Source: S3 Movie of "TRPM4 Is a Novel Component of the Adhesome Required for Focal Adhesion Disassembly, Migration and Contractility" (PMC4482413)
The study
The authors study TRPM4, a calcium-activated channel that conducts monovalent cations, and test whether it has a role in cell adhesion, migration and contractility in cultured cells, and in skin wounds of zebrafish and mice. In zebrafish they use the TRPM4 inhibitor 9-phenanthrol.

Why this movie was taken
It is the untreated control of the zebrafish wound assay; companion movies show larvae given DMSO (vehicle) or 9-phenanthrol. A wild-type (Tübingen) larva, 76 hours post-fertilization, was anaesthetised with tricaine, mounted in 1% low-melting agarose, and wounded in the tail with a 0.125 mm-diameter dissection needle. Single panel, greyscale, apparently transmitted light; no fluorescent marker is described. The tail enters from the left and the wound is at its right-hand edge in the first frame. The caption gives one image every 2 min for 30 min, but the file has 29 frames, so the true interval per frame is uncertain. No clock or scale bar is visible in the frames supplied.

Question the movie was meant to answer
In an untreated larva, what happens to the tail wound and the tissue around it over the recording, and when?

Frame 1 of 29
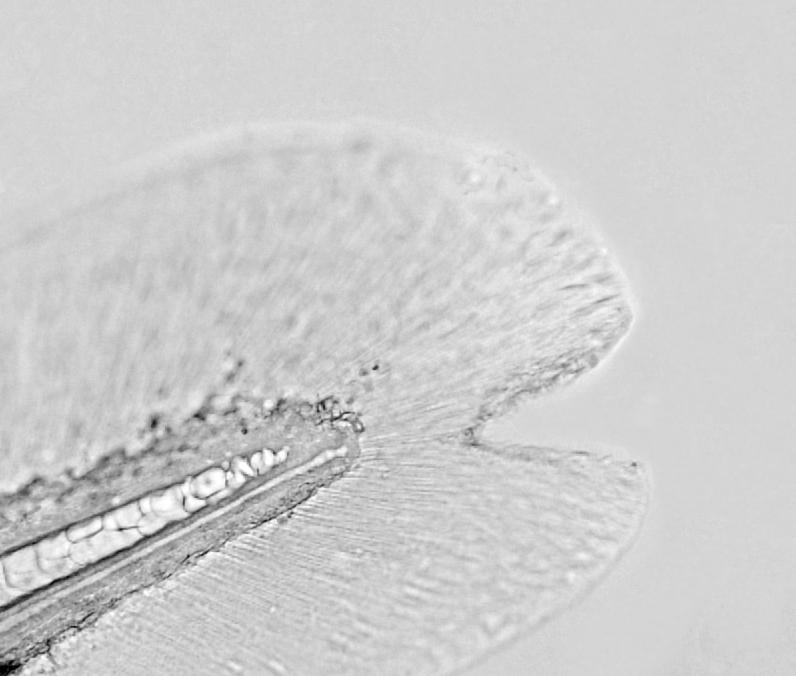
The caudal fin fold of this 76-hour larva is a thin double sheet of epidermis, each side two cells thick at this age, enclosing a collagenous matrix and scattered mesenchymal cells. Actinotrichia, the stiff collagen-like fibres that support the fold, show as fine lines fanning out from the end of the body axis. The large bright vacuolated cells of the notochord mark that axis, flanked by what is probably the spinal cord with its pale central canal, and by dark pigment cells.

The needle has split the fold from its margin inward, roughly along the fibres, leaving a deep open V whose apex stops short of the notochord. The axis looks intact, so this is a fin-fold wound. Both cut edges are dark and granular, especially at the apex and along the larger lobe, probably crumpled, bunched epidermis and damaged cells.

In other larval fin wounds, injury triggers calcium signals, actomyosin contraction at the margin and epidermal migration within minutes. TRPM4, opened by calcium, could influence these steps by letting in sodium and depolarising cells. This uninhibited larva supplies the normal course against which 9-phenanthrol is judged. One frame cannot show whether contraction has already begun.

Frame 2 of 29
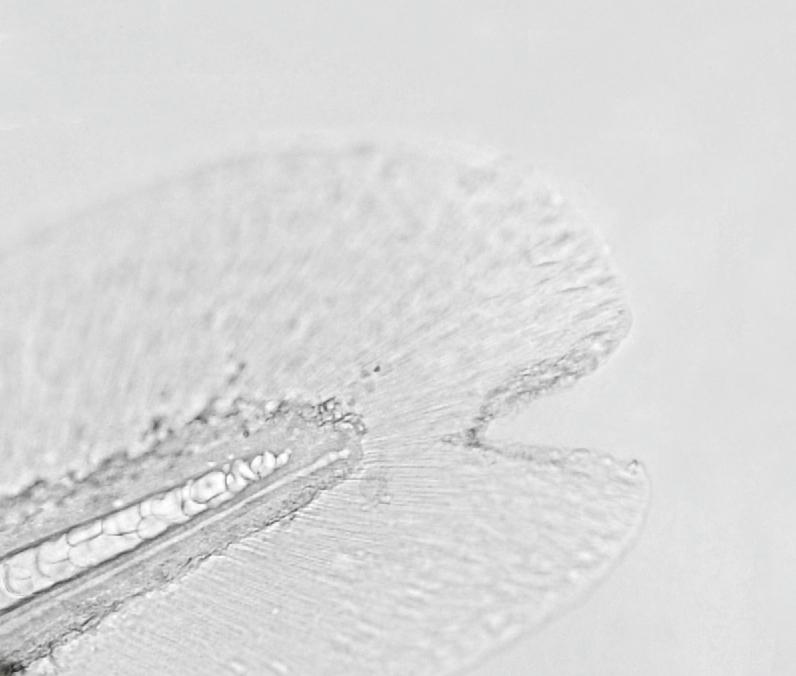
The cut epidermis is probably contracting and gathering at the wound margin, and the gap is just starting to narrow. The granular band along the larger lobe is broader and more continuous, and the corner where this cut meets the old fin margin is blunter. The opposite edge has become knobbly, with small rounded bulges that could be contracting or swelling cells. At the apex, dark tissue reaches slightly further toward the body axis, as if the fold there is puckering. An actomyosin pull would suit this pattern, but passive recoil or swelling of damaged cells in hypotonic water could also thicken the edge. In lacerated fins of three-day larvae, basal cells also begin crawling toward the wound within about two minutes (PMC7721437).

The larger lobe's cut edge lies closer to the opposite one, leaving the V roughly a tenth narrower along most of its length, while its apex and lobe tips are almost where they were. The notochord stays in place; its altered cell outlines, and a granular patch newly visible beside the axis tip, may only reflect a focus shift, which also makes the edge thickening provisional.

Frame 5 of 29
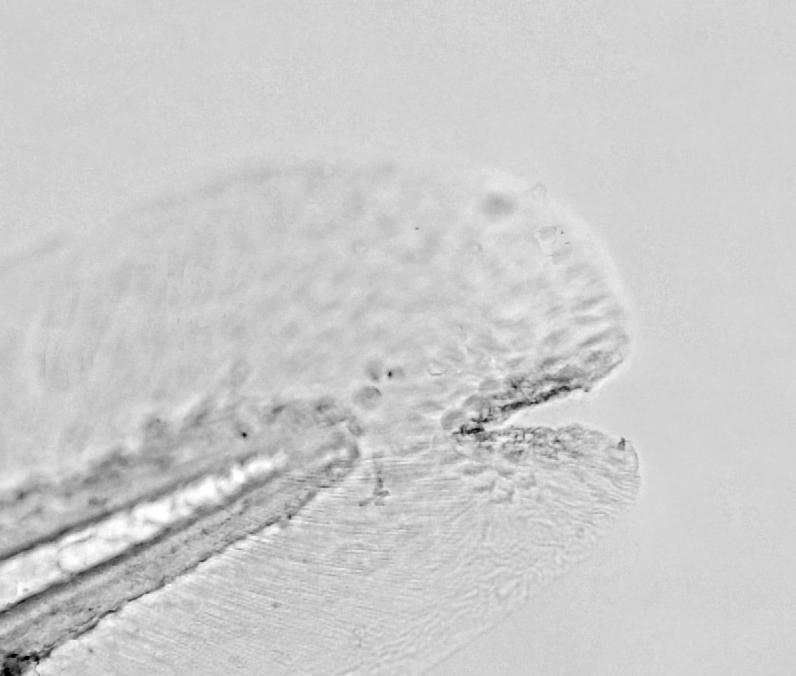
The wound is closing: the cut edges are gathering and both fin lobes are being drawn inward. The V's gap has narrowed to a little under half, while the notochord tip has held nearly still and the outer margins of both lobes have moved toward the wound, so the fold itself is deforming. The gap narrows gradually at first, then takes its largest step just before the current frame.

A sustained, two-sided pull argues against a single elastic recoil. It fits actomyosin contraction at the margin, but also crawling of the deeper epidermal layer. In other larval fin wounds the superficial cells mainly contract as a purse string while the basal cells mainly migrate (PMC7721437), and neither can be told apart here. Epidermis is bunching into thick, ridged bands, with some of their darkness due to a darker, higher-contrast frame. The smaller lobe's edge now bulges into the gap, and its matrix and actinotrichia wrinkle behind it, as expected if a shortening margin compresses a fibre-stiffened sheet.

Rounded bodies near the apex and axis tip are probably swollen or detaching cells. Actinotrichia fading in the larger lobe probably reflects changed focus, not fibre loss.

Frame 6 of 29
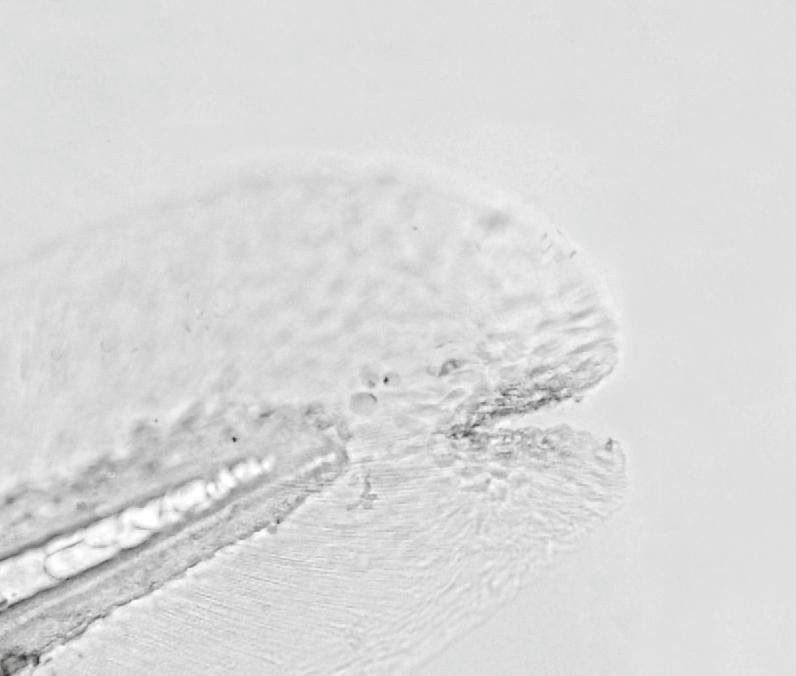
The wound margins are still gathering and pulling on the fold, and closure continues at a similar pace. The whole tail slipped toward the body, so movement has to be judged against the notochord and neighbouring tissue. On that basis the inner part of the gap is roughly a quarter narrower, and the larger lobe's outer margin near the wound has drawn further inward. The two bunched edges are nearly in contact next to the apex, while the V stays open at its mouth. Whether the epidermal sheets have fused there cannot be seen.

Strain is spreading away from the cut. Folds in the larger lobe now fan more clearly from its thickened edge toward the fin margin, and wrinkles in the smaller lobe reach closer to its outer border. This fits a shortening, probably actomyosin-driven margin compressing the fibre-stiffened matrix. Crawling epidermis could also contribute, but no advancing cell front is visible.

The sharper notochord vacuoles reflect focus; the axis itself shows no injury response.

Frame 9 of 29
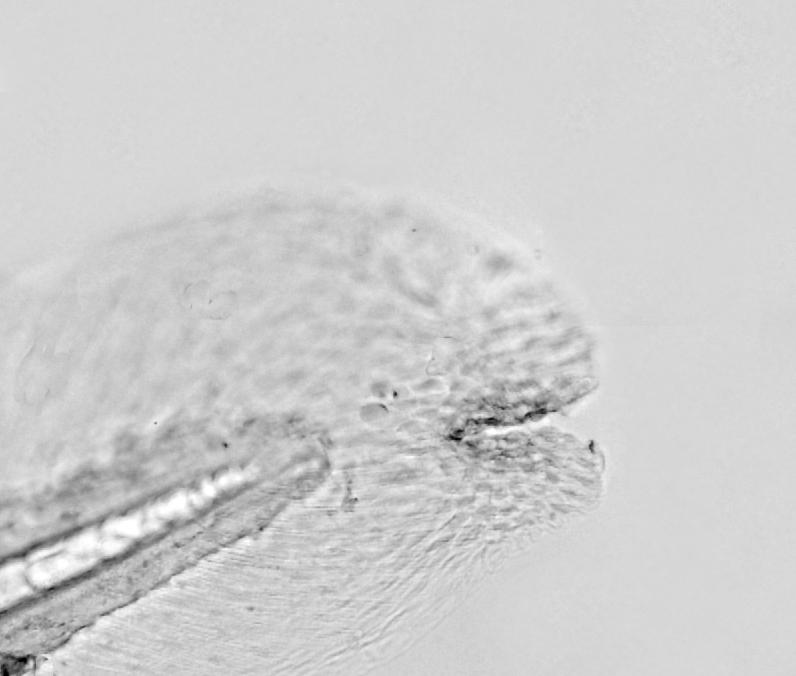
The wound margins keep gathering and have now drawn the inner part of the V down to a narrow slit. Nearly all of this narrowing comes in the first frames of the interval, after which the slit width levels off. The mouth also narrows somewhat but stays flared. The surrounding fold is being gathered toward the injury too. Relative to the axis tip, the apex and the cluster of rounded bodies have moved toward the fin margin, and the bodies have closed in on the apex, while both lobes' outer margins continue inward.

This convergence fits a taut, probably actomyosin-driven margin acting as the shortest part of the sheet. The fibre-stiffened matrix buckles in response: ridges deepen across the larger lobe, a curved fold appears well away from the cut, and creases in the smaller lobe's fold sweep toward the wound. Migrating basal epidermis could add to the tissue movement, but no crawling front is resolved.

Because the rounded bodies near the axis move together, they are more likely embedded in the fold than detaching, as I suggested earlier. Fusion along the slit cannot be judged, and dimmer illumination exaggerates the edge's darkness.

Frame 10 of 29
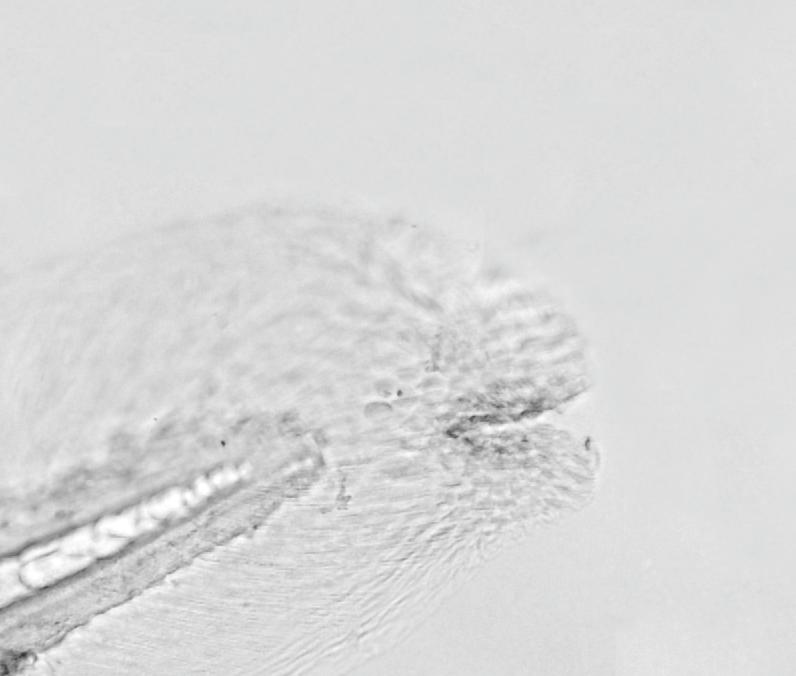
The fold is still being gathered toward the wound, and this interval's main change is well away from the cut. Measured against the axis tip, which slipped slightly with the whole tail, the larger lobe's outer margin has drawn inward and its contour now dips where the curved fold meets it; the smaller lobe's outer margin moves in a little as well. The sheet is therefore probably buckling right out to its free edge, as expected if tension from a shortening, probably actomyosin-rich wound margin is transmitted through the fibre-stiffened matrix. Some tilting of the larger lobe out of focus could exaggerate this.

The wound itself changes little: the inner slit keeps its width and stays open along its length, and any narrowing of the mouth is very small. The rounded bodies again edge from the axis tip toward the apex, supporting their being carried within the fold. Notochord cells keep their arrangement, so the axis shifts without deforming. The paler wound edge follows brighter illumination and does not indicate relaxation.

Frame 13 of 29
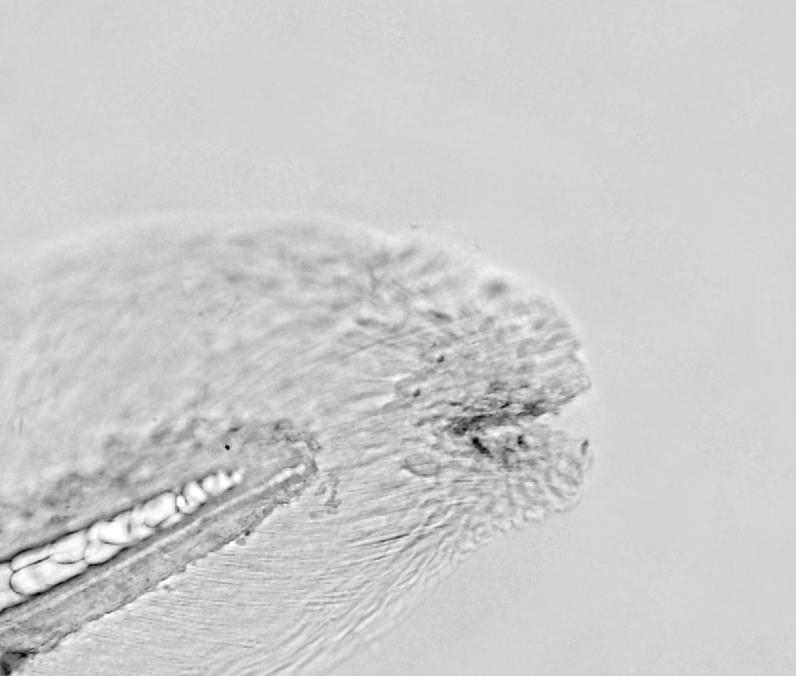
The wound is now being pinched off partway along its slit. The smaller lobe's bulging edge comes up against the bunched edge of the larger lobe, so the slit that was continuous at the start of the interval is split: a pale pocket lies on the apex side of the contact, while the mouth stays open on the other. The edges look apposed, but I cannot say they have fused. Dark clumps, probably compacted epidermis, become distinct along the smaller lobe's cut edge beside the pocket and move outward relative to the axis.

The fold is still being gathered, most clearly in the smaller lobe, whose outer margin moves well in toward the axis; the larger lobe's margin moves less. A dark granule near the rounded bodies has moved steadily toward the injury relative to the axis tip, while the granular patch beside the axis has held its place.

Actinotrichia now show as straight lines converging from the axis and larger lobe on the apex. Focus has shifted, so they are newly visible rather than newly formed, which supports my reading that their earlier fading was optical. Their convergence suggests that the matrix is being pulled together by a contracting, probably actomyosin-rich margin, with crawling epidermis a possible helper. The rounded bodies have largely gone out of focus, so their fate is unclear.

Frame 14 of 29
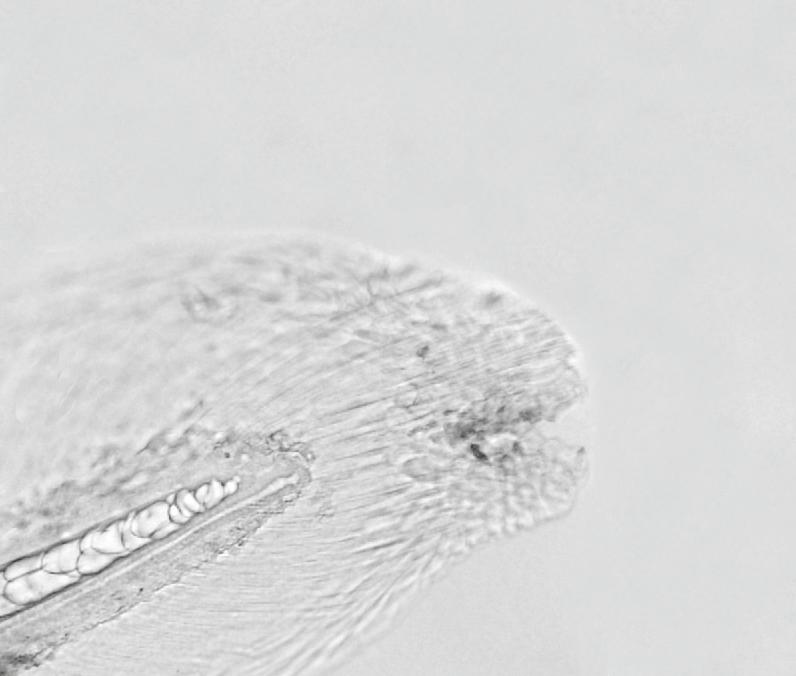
The inner part of the wound now looks cut off from the outside. Faint tissue edges cross between the lobes on the mouth side of the pale pocket, where a narrow channel was still visible one frame ago, leaving only a shallow notch open. A focus change makes part of this sudden, and touching edges would look the same as fused ones, so closure is likely here but sealing is unproven.

The fold behind is still being drawn in. Judged against the axis, which slipped with the whole tail, the larger lobe's outer margin moves inward by more than that slip, mainly on the body side, where its contour flattens. Near the wound the lobe barely moves, and the mouth is as wide as before. The epidermal margin is therefore probably holding its tension while slack in the fibre-stiffened matrix is taken up further back, although a lobe tilting in depth could look similar.

Actinotrichia now stand out across much of the larger lobe and converge on the injury from both sides of the axis. The refocusing reveals their strained arrangement rather than a sudden realignment. It also explains the paler wound edge and the fading granules behind the apex. The notochord stays intact.

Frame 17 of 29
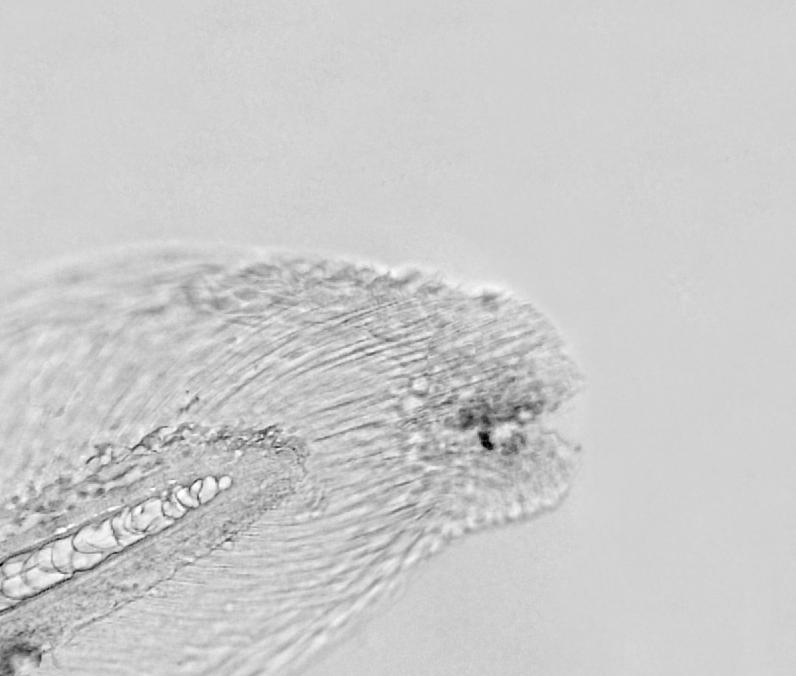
The fold is still being compressed around the injury although the wound's mouth remains about as open as before. Judged against the notochord, the larger lobe's outer margin draws inward on the body side, and the smaller lobe's outer edge moves in strongly. The fold behind the wound therefore narrows from both sides without closing the mouth. The dark clump bordering the pale pocket also moves outward relative to the slipping axis, so the base of the wound is separating from the axis tip. Continued tension in the bunched, probably actomyosin-rich wound margin could do this, with the flexible matrix yielding more readily than the compacted edges; crawling epidermis and tilting of the fold could contribute.

Actinotrichia in the larger lobe now form strong arcs bending toward the wound, behind a crumpled outer margin. Refocusing exposes much of this, but the margin's displacement supports real bending. Rounded bodies are visible again behind the apex, consistent with their staying in the fold.

A dark granule in the larger lobe outruns nearby fibres, blurs and disappears, so it is probably loose or a separate cell. It is not the granule I followed beside the rounded bodies, which keeps moving with the tissue behind the apex. Fusion remains unresolved.

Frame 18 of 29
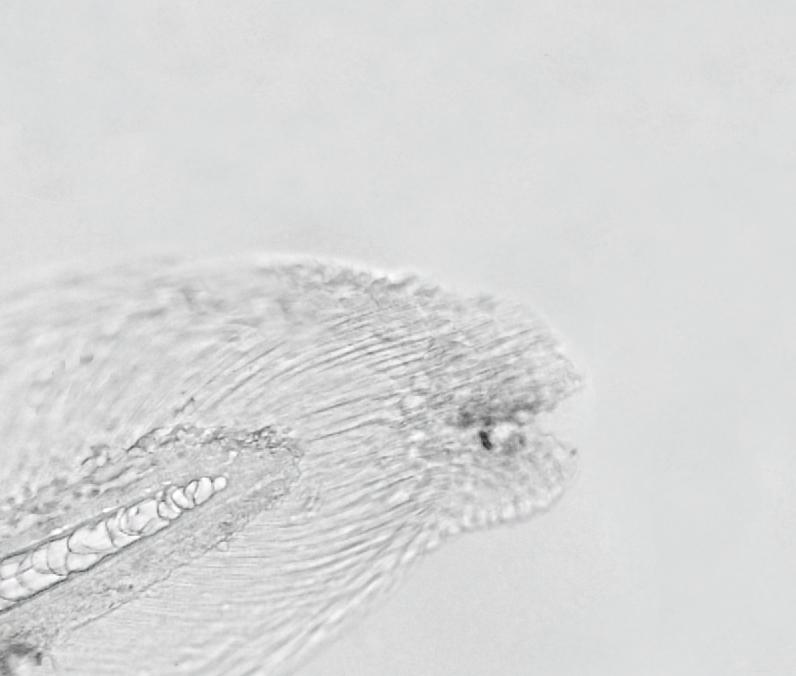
The wound is holding its shape while both lobes are still drawn in slightly behind it. The bunched edges, the pale pocket between them and the flared mouth keep almost the same arrangement, so the epidermis gains no visible closure here. The notochord slips toward the body while the wound stays put and the fibres between them move by an intermediate amount. This separation is small but matches the pace of the previous interval, so the base of the wound is probably still being drawn away from the axis, stretching the matrix between them.

The larger lobe's outer margin sits closer to the axis, most clearly on the body side and much less near the wound, and the smaller lobe's margin also edges inward. Sustained, probably actomyosin-based tension in the wound margin could still be taking up slack in the matrix. However, the crumpled epidermis there has also blurred, so the larger lobe may be tilting in depth.

The actinotrichia stay bent toward the injury without visible straightening, so the fold is not springing back. At least one rounded body keeps its place behind the apex, again consistent with being embedded. The paler wound edge follows brighter illumination, not dispersal of the bunched cells.

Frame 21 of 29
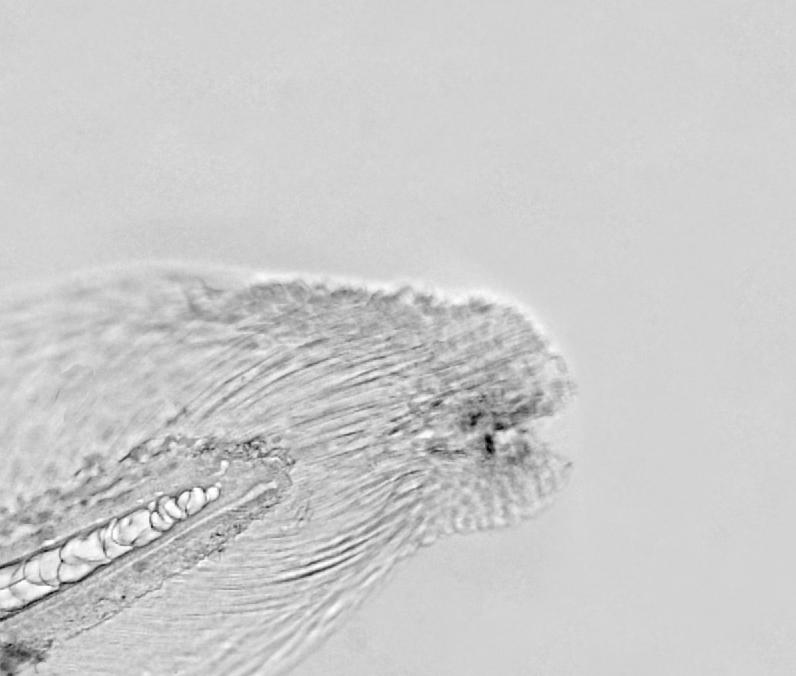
The wound is becoming shallower rather than closing at its mouth. The axis slips slightly toward the body and both lobe tips move back with it. The dark granule at the inner end of the gap instead edges outward, so its distance from the tips shrinks. It can be traced back to a clump on the smaller lobe's cut edge, and a rounded body behind the apex moves outward too, so tissue is probably moving rather than a loose particle. The pale pocket beside it has become a little smaller late in the interval, although refocusing contributes and fusion still cannot be judged. A taut, probably actomyosin-rich margin could draw the apex outward like a purse string, and crawling epidermis could do the same.

Both lobes' outer margins continue to move toward the axis, and the larger lobe's crumpled epidermis now appears along a longer stretch. In the smaller lobe's fold, actinotrichia bend more sharply beside the wound, which suggests that the matrix is still being compressed there. Stronger contrast exaggerates the crumpling and the bending. The mouth stays as open as before.

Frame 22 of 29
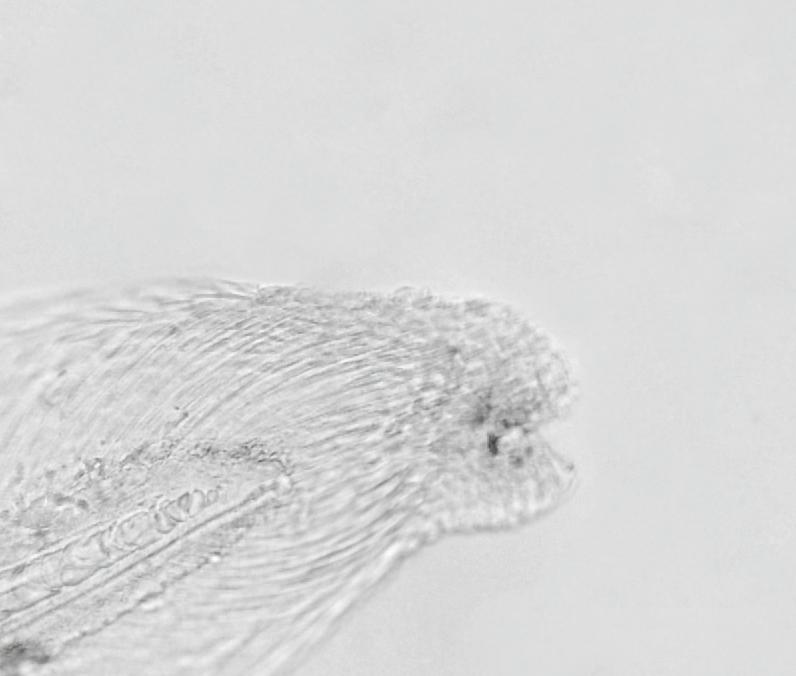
The wound itself is holding, while the larger lobe is still being drawn toward the axis behind it. With the axis tip almost still, that lobe's outer margin sits further in on the body side but scarcely moves beside the wound. This repeats the earlier pattern and suggests that the compacted, probably actomyosin-tensed epidermis resists further narrowing while looser fold yields, though tilting in depth could contribute.

Actinotrichia now show as continuous arcs from beside the axis almost to the larger lobe's free edge, all bending toward the injury, so the matrix is distorted across the lobe's width. Refocusing reveals them, and also blurs the notochord vacuoles and softens the crumpled epidermis, so neither is a cell response.

The dark granule keeps nearly the same place relative to the surrounding tissue, and the mouth stays open. The pale pocket beside it is smaller than before, but the focus change in this frame could account for that. Its outline therefore gives no firm sign of progress, and fusion there remains unsupported.

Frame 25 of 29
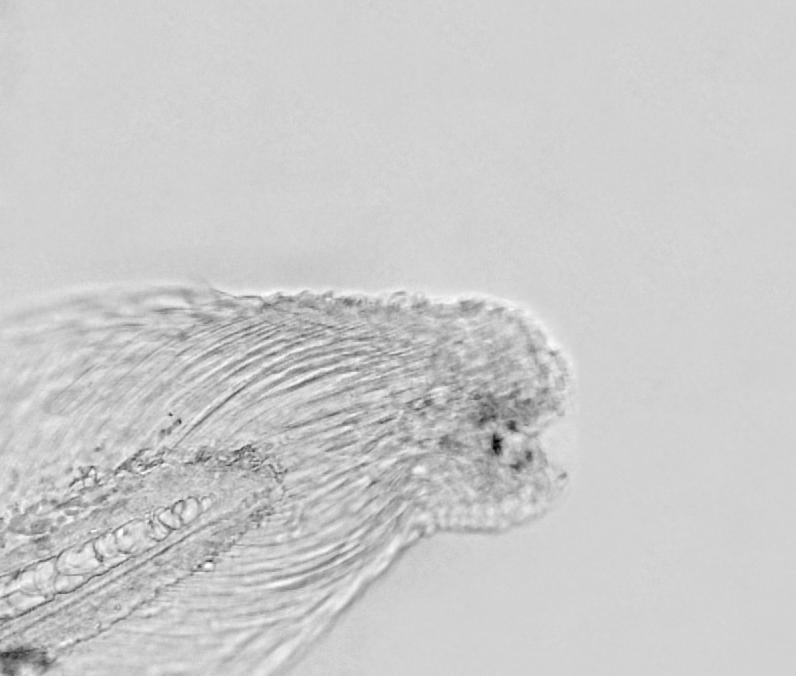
The fold's inward gathering is slowing, while the base of the wound is probably still being drawn outward. The axis slips slightly toward the body and away from the larger lobe, and that lobe's outer margin moves little further than this slip, unlike in earlier intervals. The slack in the fibre-stiffened matrix may be nearly taken up. Its actinotrichia stay strongly arched, so the strain is held without springing back; their sharper outlines come from focus and contrast.

The dark granule continues to move gradually away from the axis tip and toward the mouth. Late in the interval, a bright spot in the smaller lobe's fold shifts the same way, so local tissue probably moves with the granule. This modestly strengthens the case for a shallowing wound under a taut, probably actomyosin-rich margin, although crawling epidermis could also contribute.

The mouth stays open and the pale pocket persists, so fusion remains unsupported. Regular bulges along the smaller lobe's outer margin are probably compressed epidermal cells or folds.

